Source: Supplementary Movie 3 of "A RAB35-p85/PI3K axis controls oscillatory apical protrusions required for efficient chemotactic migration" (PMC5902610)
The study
The authors work with cultured mouse embryonic fibroblasts (MEFs) and other cells. They study circular dorsal ruffles (actin-rich, ring-shaped protrusions on the upper surface of the cell), how these relate to cell migration towards growth factors, and what RAB GTPases do in them.

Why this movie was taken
It is part of the basic description of how MEFs behave when a growth factor comes from one place rather than from all around. The cells were kept without serum for 1 h, and PDGF (20 ng/ml) was then delivered locally with a micropipette. No gene manipulation is stated. Single panel, phase contrast, no fluorescent marker: grey levels show optical contrast, not a particular protein. The green arrow at the upper left marks the point of PDGF delivery. One frame every 20 s for about 20 min; the printed clock (min:s) runs from 00:00 to 19:40. Whether delivery begins exactly at 00:00 is not stated. Scale bar 20 µm.

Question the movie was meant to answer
How do the upper surface and the edge of the cell change, if at all, during local PDGF delivery, and where and when?

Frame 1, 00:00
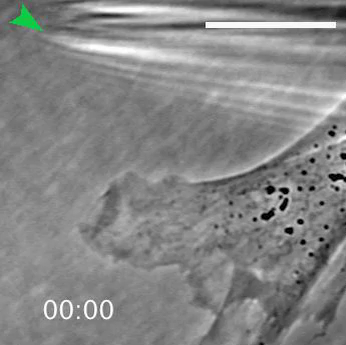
This fibroblast is a crawling cell that has spread a thin, actin-supported lamella away from its thicker, organelle-rich body, and it is about to meet PDGF from a pipette tip lying beyond its front, on the side of its concave flank. In fibroblasts generally, PDGF receptors activate PI3-kinase and Rac, and Arp2/3-branched actin then pushes membrane out at the edge as lamellipodia or up from the upper surface as ruffles. Circular dorsal ruffles are closed rings of such folds, usually lasting minutes and linked to macropinocytosis and receptor uptake. A point source asks whether the cell places these responses toward the ligand or all over.

For now the cell looks already polarised but only modestly active. Its lamella ends in an irregular margin with a dark band just behind the tip, probably a small peripheral ruffle or thickened fold left from basal protrusion. The smooth, inward-curving flank suggests an edge under contractile tension between adhesions, with little protrusion. Phase-dense granules, perhaps lipid droplets or lysosomes, fill the body and thin out toward the lamella, whose upper surface carries no closed ring. Sheets and edges below may belong to this cell or an overlapping neighbour. One frame cannot show whether PDGF has arrived.

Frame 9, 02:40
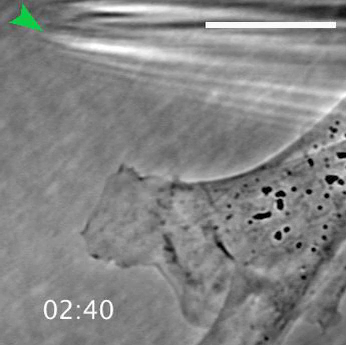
The cell has begun raising its upper surface into actin-driven folds, probably the first sign of PDGF signalling here. Through 02:00 the lamella shows mainly a mottled, granular texture. At 02:20 a broken row of dark spots lines up across its rear part, and by 02:40 dark, short ridges stand out, one on this row and another at the border with the granule-rich body. The lamella-side line therefore leads slightly. Such rapid appearance suggests Arp2/3-driven actin assembly lifting the dorsal membrane, plausibly downstream of PI3-kinase and Rac. The two broken lines might be opposite sides of a developing ring, but no closed circular ruffle exists yet, and separate linear ruffles remain possible.

Before that, the edge was remodelling. The band behind the tip disappeared within about the first minute, supporting a transient peripheral ruffle. The flank facing away from the pipette spread a few micrometres into a smooth sheet, while the front tip did not advance. On the pipette side, a thin sheet filled the part of the concave flank next to the front corner by about 01:20, then folded into a dark ruffle at 02:20 and drew back; only the rest of that flank stayed quiet. Early protrusion is therefore present on both sides of the cell, with no clear preference for PDGF.

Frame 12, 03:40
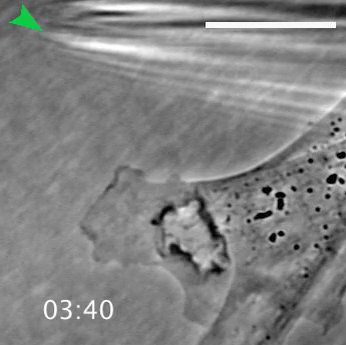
The cell has assembled a circular dorsal ruffle: the two ridges turned out to be opposite walls of one structure. By 03:00 both walls have lengthened and a scalloped fold joins them at the end away from the pipette. By 03:20 the pipette-facing end curves inward, and by 03:40 the ring is nearly closed, though its wall is still thin or faint in places. Linking up within about a minute suggests that Rac- and Arp2/3-driven actin assembly spread between neighbouring patches, rather than growing from one point.

The walls also darken and thicken, consistent with taller or more densely folded membrane. The ring is widest around 03:20, about 10 µm across its short axis, and then narrows to about 8 µm as its lamella-side wall starts back inward; its long axis shortens from roughly 15 µm at 03:00 to 12 µm at 03:40. Its paler interior could be thinner cytoplasm, but phase halo may contribute.

The ruffle sits between lamella and granule-rich body, not at the edge nearest PDGF. The flank facing away from the pipette ruffles briefly around 03:00 and then draws back slightly, and the front does not clearly advance, so the strongest response is dorsal.

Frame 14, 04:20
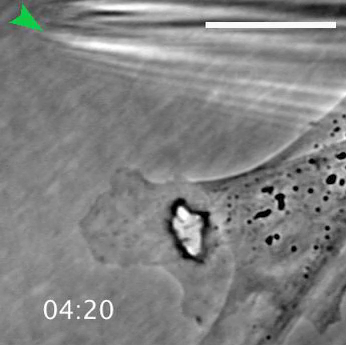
The cell has closed its circular dorsal ruffle and is drawing it inward like a purse string. At 04:00 the wall still has a gap at the end away from the pipette. By 04:20 it is a nearly continuous, thicker dark rim, and the enclosed area has fallen by at least half since 03:40. The short axis narrows from roughly 8 to 5.5 µm. The two walls take turns: the lamella-side wall moves in by about 1 µm up to 04:00 while the body-side wall stays put, and the body-side wall then comes in by about 1 µm by 04:20. The ring is thus constricting rather than simply drifting. Inward-travelling actin assembly with disassembly behind it could do this without a contracting belt; in other PDGF-treated mouse embryonic fibroblasts, circular dorsal ruffles form and travel at similar speed when myosin II is inhibited (PMC3080874). Phase contrast cannot show which acts here.

The folds are probably becoming taller and more crowded, though the brighter interior may largely be phase halo from steeper walls. Small folds persist inside, but no macropinosome is visible.

Meanwhile, the thin ruffles along the front margin mostly fade by 04:20 without advancing it, leaving a faint fold at the pipette-facing corner. Possibly actin regulators are being drawn to the dorsal ring, but coincidence remains possible.

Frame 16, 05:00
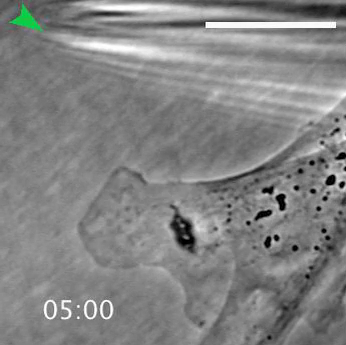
The circular dorsal ruffle is collapsing onto itself, so the cell is ending this round of dorsal protrusion by closing the ring. At 04:40 its walls still enclose a bright, narrowed interior. By 05:00 they have met in a compact dark knot, about 6 by 3.5 µm, with only a few bright pockets inside and a thin thread left at the pipette-facing end. The body-side wall now does most of the travelling, about 2 µm since 04:20, while the lamella-side wall moves well under 1 µm. This reverses the order at the start of closure, when the lamella-side wall moved first, so neither wall is simply anchored; perhaps actin turnover shifts from one side to the other.

The knot is probably crowded folds of membrane and actin. Its pockets may be trapped fluid about to become macropinosomes, but gaps between folds would look the same, and no separate vesicle has left.

Meanwhile, the front lamella fills its notches and becomes smoother, advancing by roughly a micrometre in places, and its pipette-facing corner darkens into a short ruffle. Edge protrusion may be resuming as the ring closes; the timing alone does not show that one causes the other.

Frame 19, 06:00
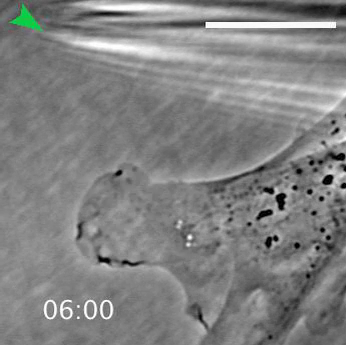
The cell has finished dismantling its circular dorsal ruffle and appears to have turned part of it into endocytic vesicles. By 05:20 the dark knot has shrunk and a bright sphere sits at its pipette-facing end. By 05:40 the folds are almost gone, leaving four round, phase-bright bodies, each just under 1 µm wide, in a row where the walls met. They persist at 06:00 with little movement, so they are probably fluid-filled macropinosomes sealed at several points along the seam. Without a fluid tracer, still-open pockets remain possible.

The cell's activity now shifts to its edge. The front margin facing the pipette bulges from straight to convex, advancing about 2 µm, and a thin lobe spreads at its corner. The opposite margin instead throws up dark ruffles from 05:40, extending by 06:00 as the edge withdraws by about 1 µm, suggesting poorly anchored lamellipodium folding back. This asymmetry is consistent with protrusion becoming biased toward PDGF, but one brief episode cannot establish guidance.

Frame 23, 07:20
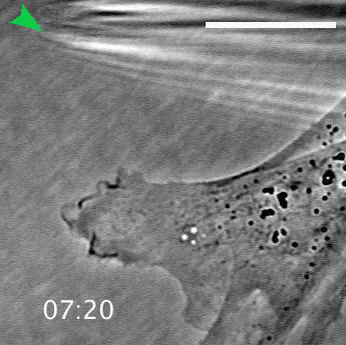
The cell is now working mainly at its front edge, pushing out lamellipodia that fail to hold. From 06:20 to 07:00 a thin sheet carries the tip forward by 2–3 µm, mostly along the cell's existing axis. By 07:20 it has narrowed and folded. Dark ruffles also roll over the pipette-facing corner, where the earlier bulge has been lost, and the margin facing away retreats about another micrometre. Actin assembly is probably outpacing the formation of stable adhesions, so membrane lifts back. Ruffling on both sides weakens my earlier suggestion of a bias toward PDGF.

The phase-bright bodies rearrange from a row into a tight cluster by 06:40, with three clear ones remaining and the largest now about 1 µm wide. Their independent movement supports sealed macropinosomes rather than gaps between folds. Fewer, larger vesicles suggest fusion, although some may have left focus. They drift only slightly toward the body, and no second dorsal ring has formed.

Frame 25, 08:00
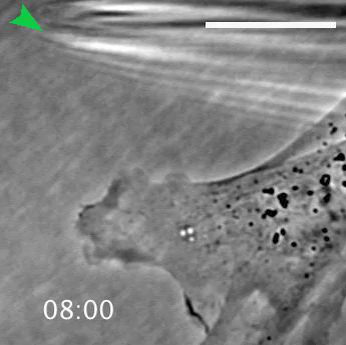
The cell is taking down the lamellipodium that failed to hold and starting protrusion at new sites along its margin. The front tip draws back by about 2 µm, and the sharp ruffles at both front corners soften into broad bands lying slightly inward. This fits folded membrane sinking back and moving rearward as its actin disassembles.

The concave flank facing the pipette, quiet behind the corner since its brief early ruffle at about 02:20, pushes out small rounded lobes just behind the front corner. They are barely visible at 07:40 and extend about 1 µm by 08:00, so they are probably thin lamellipodia from newly active Rac. The flank facing away also ruffles: a short fold at 07:40 lengthens to roughly 7 µm while the edge straightens and withdraws slightly. Both sides are therefore active, but here the pipette side gains area while the far side folds back. That difference could reflect the PDGF gradient or local adhesion.

The three probable macropinosomes crowd closer without visibly fusing or moving toward the body, and no new dorsal ring appears.

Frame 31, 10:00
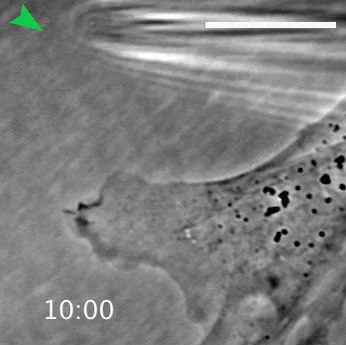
The cell first rebuilds a flat front lamellipodium, then folds it back, a second cycle of protrusion without lasting hold. By 09:20 the earlier ruffles have faded and a thin sheet carries the tip forward by 1–2 µm. Small folds return at 09:40. By 10:00 sharp ruffles line a narrower, notched tip, leaving a thin spike that could be a retraction fibre. Actin assembly has probably again outrun adhesion. The pipette tip shifts by roughly 5 µm between 09:40 and 10:00, but ruffling started before this was visible.

Both flanks also quieten: the pipette-side lobes fold at 08:20 and are lost by about 09:00, so their gain was transient, while the far-side fold sinks into a broad patch.

The probable macropinosomes dim steadily from about 08:20 while nearby granules stay sharp; by 09:40 their summed brightness is about a quarter of its 07:00 value. All three remain as faint bodies at 10:00, two of them now touching, so they fade in place rather than vanish. This fits maturation with fluid loss, though slight focus change may contribute. A blurred dark body crosses the granule-rich region from 09:00, perhaps an organelle or debris above the cell. No new dorsal ring forms.

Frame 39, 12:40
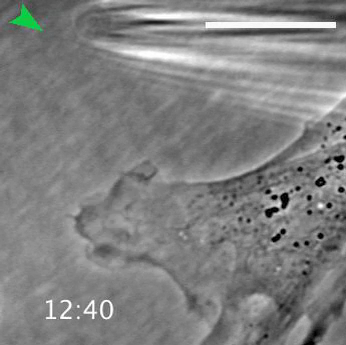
The cell runs a third protrusion cycle, but now spreads it across several sites instead of one tip. By 11:00 the folds at the tip have softened into a broad band inside the margin, and thin sheets extend ahead of it, widening the front. The side facing away folds into a sharp ruffle at 11:20–11:40. The pipette-facing corner folds at 11:40, then regrows as a lobe by 12:20, reaching about 3 µm beyond its 10:00 position. By 12:40 this lobe also folds, and the tip sits slightly behind where it began. Actin assembly therefore keeps exploring without net advance; the lobe's direction suits the gradient but is not yet stable.

Low, irregular folds surround a paler patch in the front lamella, without forming a closed ring. The probable macropinosome remnants linger there, dimmer, and have not moved toward the body. Another phase-bright sphere brightens among the granules from 11:00, perhaps a vacuole entering focus; its origin is not visible.

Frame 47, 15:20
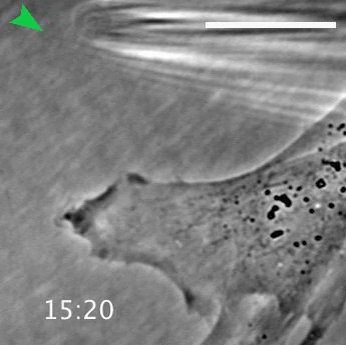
The cell refocuses protrusion from scattered lobes onto a single pointed front, which again ends in heavy ruffling. The pipette-facing corner lobe folds flat at 13:00 and is reduced to a dark stub by 13:40, so its growth toward PDGF was also transient. Meanwhile a thin sheet carries the tip forward. Its margin folds sharply, first on the side facing away from the pipette at 14:00. A faint sheet then fills the notch on the pipette-facing side by 14:20, and ruffles line that margin by 15:00.

By 15:20 the folds crowd into a dark mass at the tip, which still lies about 2 µm ahead of its 12:40 position. Branched actin is probably lifting weakly attached membrane there. At the same time the flank facing away darkens along its length, first near the front at about 14:00 and then at its rear end by 14:40–15:20. Ruffling at the tip thus reaches the pipette side, but it also strengthens on the opposite flank, so it does not shift toward PDGF, and the advance follows the cell's existing axis.

The low folds around the pale lamellar patch disperse by 13:40, so they were not an incipient dorsal ring; the new bright area beside the tip may be halo. The macropinosome remnants persist, faint, without moving toward the body.

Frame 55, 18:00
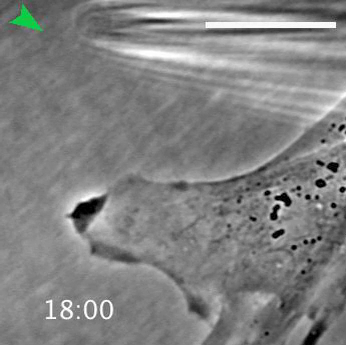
The cell stops extending its front and piles the lamellipodium there into a thick, folded cap. The ragged folds at the tip gather into a compact dark knot by 16:20, then spread along the pipette-facing margin into a sharp wedge about 6 µm long by 17:40. Its darkness and strong halo suggest tall or layered membrane, probably sheets folded back while actin keeps assembling or myosin pulls. The tip ends about 1 µm behind its 15:20 position, so that advance was only partly kept, but this cap lasts longer than most earlier edge ruffles.

At the pipette-facing corner, the dark stub flattens into a faint, smooth lobe by 16:40, perhaps membrane settling back down. The side facing away instead sharpens a broad ruffle about 7 µm long by 17:40, and another fold darkens farther back. Ruffling therefore remains on both sides, with no sustained turn toward PDGF. Faint macropinosome remnants persist in the lamella, and no second dorsal ring closes.

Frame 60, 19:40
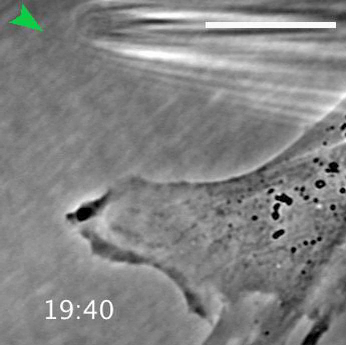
The cell is consolidating its folded front, holding its outline almost still while membrane rearranges along the edge. The cap at the tip loses its thin flap on the side facing away from the pipette by 19:00, and the rest tightens into a narrower wedge with a rounded, very dark core. This suggests the folds are being drawn together, perhaps by myosin pulling or by actin disassembling in the flap. A fine spike at the tip thickens into a small knob by 19:40, gaining well under 1 µm.

On the flank facing away, the two separate ruffles extend toward each other and form a nearly continuous band by 19:20, although that edge does not advance. Rac activity is probably spreading along this margin while adhesion stays limited. The pipette-facing lobe remains quiet, and a small fold behind it fades.

The macropinosome remnants can no longer be told from lamellar texture. By the movie's end, only one dorsal ring has closed, early on, and later edge ruffling has produced no sustained turn toward PDGF.

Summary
A fibroblast spreads a thin lamella by assembling branched actin, which can push the edge outward or lift the upper membrane into folds. In fibroblasts generally, PDGF drives both through PI3-kinase, Rac and Arp2/3; none of these is visible here. The lamella begins with modest edge activity on both sides (00:00–02:20). Dorsal folds start as a row of spots at 02:20, form short ridges by 02:40, link into a nearly closed ring by 03:40, tighten into a continuous rim by 04:20 and collapse into a knot at 05:00. By 05:40–06:00 the folds have gone, leaving phase-bright bodies that are probably macropinosomes; they cluster, dim and linger near the closure site. As the ring closes, the front margin facing the pipette bulges forward by about 2 µm (to 06:00), and the cell then works mainly at its edge. Lamellipodia extend, ruffle and fold back in repeated cycles (06:20–15:20), probably because adhesion does not secure them. The front ends as a compact folded cap beside a long ruffled flank (18:00–19:40). Its narrow tip finishes about 2 µm ahead of its starting position, with no broad lamellar advance.

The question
The movie answers this partly. It clearly shows when and where the surface changes: one circular dorsal ruffle forms between lamella and granule-rich body at about 02:20–03:40, constricts until 05:00 and is gone by 06:00. Protrusion of the front follows directly: a bulge by 06:00 and a thin sheet by 07:00, both lost soon after. Edge ruffling then dominates, on the front and both flanks (07:20, 12:40, 19:40). Lobes toward the pipette at 08:00 and 12:20 are transient, and the late ruffles are strongest at the tip and the flank facing away, so no sustained turn toward PDGF appears. The movie cannot establish that PDGF caused these events, or that the ring caused the protrusion: delivery onset is unstated, there is no untreated control, only part of one cell is visible, and the pipette shifts at 09:40–10:00.

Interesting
First, ring closure leaves several round bodies in a row rather than one vesicle (05:40–06:00), and they dim without travelling inward. Collapsing circular ruffles are known to form one or more macropinosomes (PMC5481797), so the seam may seal at several points here and the vesicles mature locally. I am fairly confident of the pattern, less of uptake or maturation. Fluorescent dextran with RAB5 and RAB7 markers would test this.

Second, front ruffles mostly fade as the ring tightens (04:20), edge activity resumes as it closes, and no second ring forms. Dorsal and edge ruffles may compete for actin regulators, or the dorsal response may adapt as receptors are internalised. Confidence is low from one cell, and the pipette shift complicates the later period. Rac biosensors, receptor imaging and repeated PDGF pulses could separate these possibilities.

Third, the two walls close in turn: the lamella-side wall moves inward by about 2 µm between 03:20 and 04:00 while the body-side wall stays put, and the body-side wall then does most of the travelling to 05:00. A single contracting belt would more simply pull both sides together, so separately timed actin fronts are a likelier guess; in other such fibroblasts these ruffles form and travel with myosin II inhibited (PMC3080874). Confidence is moderate for the motion, low for its cause. Labelled actin with local myosin or Arp2/3 inhibition during closure could test it.

